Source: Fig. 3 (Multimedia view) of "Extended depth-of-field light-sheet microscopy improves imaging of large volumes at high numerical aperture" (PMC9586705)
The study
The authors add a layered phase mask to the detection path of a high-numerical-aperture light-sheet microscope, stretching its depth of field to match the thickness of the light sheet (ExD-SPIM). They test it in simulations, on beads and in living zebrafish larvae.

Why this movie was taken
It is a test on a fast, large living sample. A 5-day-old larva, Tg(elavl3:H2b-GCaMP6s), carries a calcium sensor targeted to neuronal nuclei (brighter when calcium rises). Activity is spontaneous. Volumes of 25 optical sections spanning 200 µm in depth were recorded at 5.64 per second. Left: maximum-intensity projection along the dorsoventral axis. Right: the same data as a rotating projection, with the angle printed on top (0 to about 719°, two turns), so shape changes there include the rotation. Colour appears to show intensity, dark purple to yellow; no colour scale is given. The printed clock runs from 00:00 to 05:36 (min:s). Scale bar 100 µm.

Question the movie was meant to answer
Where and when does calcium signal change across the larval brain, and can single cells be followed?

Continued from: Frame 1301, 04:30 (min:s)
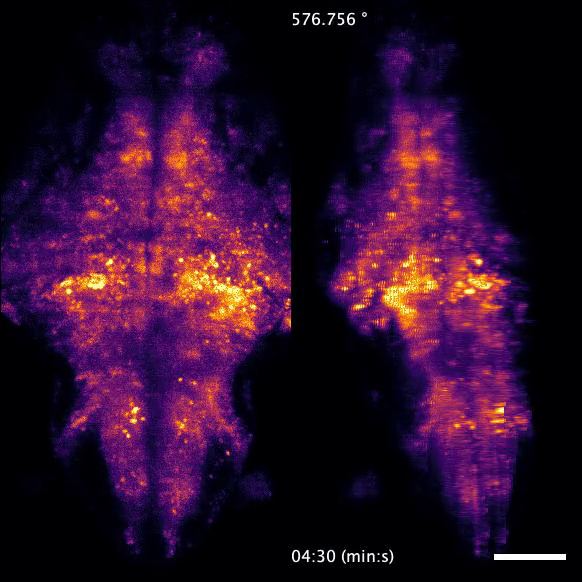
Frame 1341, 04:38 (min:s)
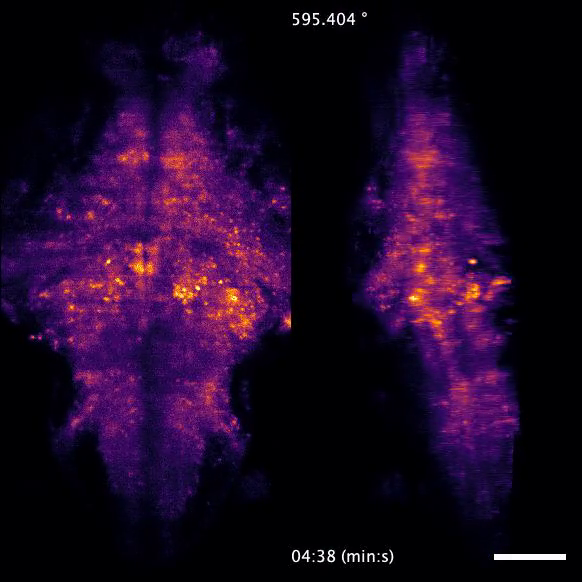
Most neurons recruited by the last event are returning to rest, while activity narrows to a few small groups. Signal falls gradually in both rostral hindbrain fields, as expected when reduced firing lets nuclear calcium clear. The row opposite the paramedian cluster breaks into scattered nuclei, whereas the cluster's side keeps two knots, one lateral and fading, the other near the original cluster and probably that cluster distinct again. Asymmetry thus outlasts another shared bout.

The deep pair hugging the midline just in front of these fields holds nearly constant calcium and stands out only because its surroundings fade, so it follows a slower course than the hindbrain burst. One nucleus in front of the fading row stays bright at the brain's surface throughout, so some single cells remain traceable.

The caudal hindbrain's persistent nuclei dim by about 04:35, favouring prolonged calcium decay over high sensor content. The caudal end also disappears, and far-lateral nuclei on both sides emerge after 04:37; a slight tilt through the imaged depth may contribute, so neither change is clear evidence of altered firing.

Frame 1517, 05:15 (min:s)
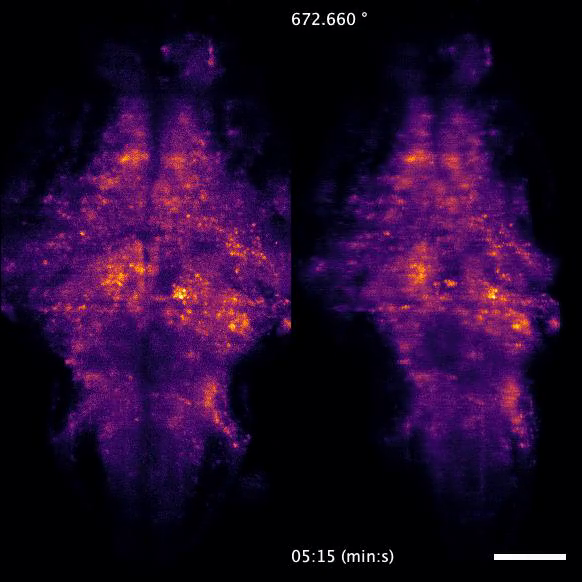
The brain spends this interval in smaller events, each tied to a small movement and without the intense caudal burst seen earlier. At 04:38–04:39 the brain steps about 4–5 µm sideways, away from the paramedian cluster's side. Within 5 s neurons opposite the cluster brighten from forebrain to lateral hindbrain, as do the near-midline hindbrain group on the cluster's side and the presumed cranial ganglion there; most dim by 04:50–04:55. At 04:58 the brain steps back toward the cluster's side, and the near-midline group opposite the cluster nearly doubles by 05:03, with nuclei just in front of the cluster. At 05:05 it steps away again: that group falls while its mirror partner rises, and nuclei opposite the cluster brighten. The active near-midline side thus follows the direction of displacement, resembling a hindbrain circuit in which one side activates with a turn and the other is suppressed (PMC4841782). Hindbrain columns gain up to about 20%, so weak premotor drive or feedback probably accompanies these bouts.

Paired lateral rostral groups brighten from 04:58 and peak near 05:08, starting before the second step. The paramedian cluster stays active throughout, probably through repeated or sustained drive. The midline pair fades after about 05:09. The ganglion's rise right after the first step fits a movement response.

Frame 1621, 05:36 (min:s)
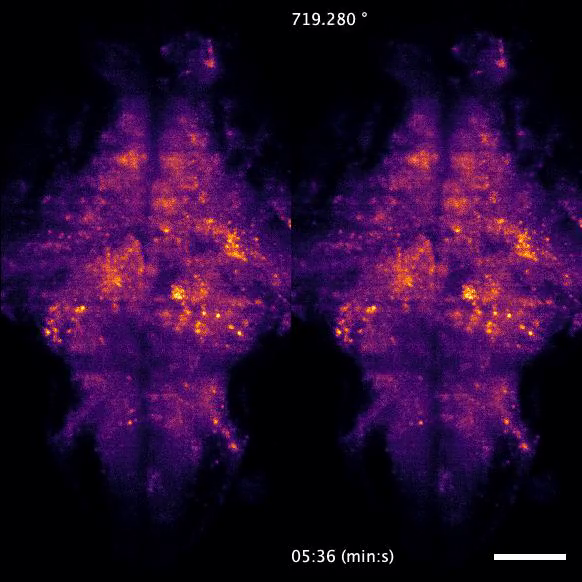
The brain passes through a lull, then a small movement begins another round of recruitment on both sides, so spontaneous activity still waxes and wanes as the recording ends. The lateral knot on the paramedian cluster's side strengthens again around 05:22, then fades by about 05:29, while the field opposite loses its intense core. The paramedian cluster stays bright throughout, further evidence that its drive is partly independent of the shared bouts.

At about 05:31 the brain steps 2–3 µm sideways, away from the cluster's side, and its overall signal turns upward. The near-midline hindbrain group on the cluster's side then gains about 70% within 5 s while its partner across the midline does not, as after the earlier shifts in this direction. Individual nuclei brighten in the lateral rostral hindbrain on both sides and become intense by 05:36, so drive probably reaches only some cells in each population, while the oblique row strengthens. Hindbrain columns rise by 10–25%, far less than in the 04:06 and 04:22 bursts. A slight depth shift could help reveal the far-lateral nuclei. Well-spaced cells can be followed for seconds; dense clusters remain mostly population signals in projection.

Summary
The larval brain generates changing activity without a given stimulus: firing admits calcium, and nuclear H2b-GCaMP6s reports it with a delay of seconds. Some activity is regional. A paramedian cluster near the midbrain–hindbrain boundary brightened by 00:15 and recurred or persisted through much of the recording. Paired lateral rostral hindbrain populations rose and fell in step from about 01:45, with strong joint peaks at 02:19, 03:39, 03:54 and 04:02, often without displacement. Other activity follows small movements. The brain stepped sideways by 2–10 µm at 00:23, 02:19, 03:28, 04:02, 04:39, 04:58, 05:05 and 05:31, and overall calcium rose each time. A near-midline hindbrain group opposite the cluster dominated after steps toward the cluster's side, its mirror group after steps away. The 04:02 step grew into the broadest event, with a large displacement at 04:05, bilateral hindbrain calcium at 04:06 and decay by 04:18. A second event recruited paired caudal columns at 04:22, with half of their rear signal gone about 4 s after the peak. Probably, shared drive, movement-related circuits and partly independent local populations act together.

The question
Partly answered. The movie clearly shows where and when signal changes at population level: paired rostral hindbrain groups at 02:19, one-sided near-midline groups after each small step, widespread hindbrain activity at 04:05–04:06 and two-sided recruitment at 04:21–04:22. Some well-spaced bright nuclei can be followed for seconds, such as the far-lateral one from 02:06 to about 02:30. Dense clusters cannot be followed reliably cell by cell, because projections overlay depths, optical sections are about 8 µm apart and tissue moves. Raw brightness also mixes calcium with sensor content, and slow nuclear kinetics hide spike order. Cell traces after motion correction in three dimensions, as relative fluorescence change, are needed.

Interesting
1. The near-midline rostral hindbrain groups respond on one side, matching the direction of the small brain steps in all eight cases; they peak about 4–9 s later. This resembles the anterior hindbrain circuit in which one side activates with a turn (PMC4841782). Co-occurrence is fairly certain, identity and cause less so. Tail recordings, atlas registration and one-sided silencing would test whether the group drives the movement or reports it.

2. The lateral rostral hindbrain pair is almost perfectly in phase, peaks at irregular intervals and often does so without displacement, while strong caudal recruitment accompanies only some events (04:02–04:06, 04:22). A gate between rostral and premotor neurons is possible, but a guess. Optogenetic activation with tail recordings, and cutting commissural axons, would separate shared input, coupling and motor output.

3. The paramedian cluster often stays active between bouts, for example around 01:40 and 04:44–05:29, and may receive sustained input or sustain itself; confidence is moderate, and lower for its tectal or cerebellar identity. The cluster's half of the brain is about 30% brighter through most of the movie, so uneven illumination or expression probably explains much of the apparent lateralisation. Voltage imaging, a calcium-insensitive nuclear label and swapped illumination sides would test both points.

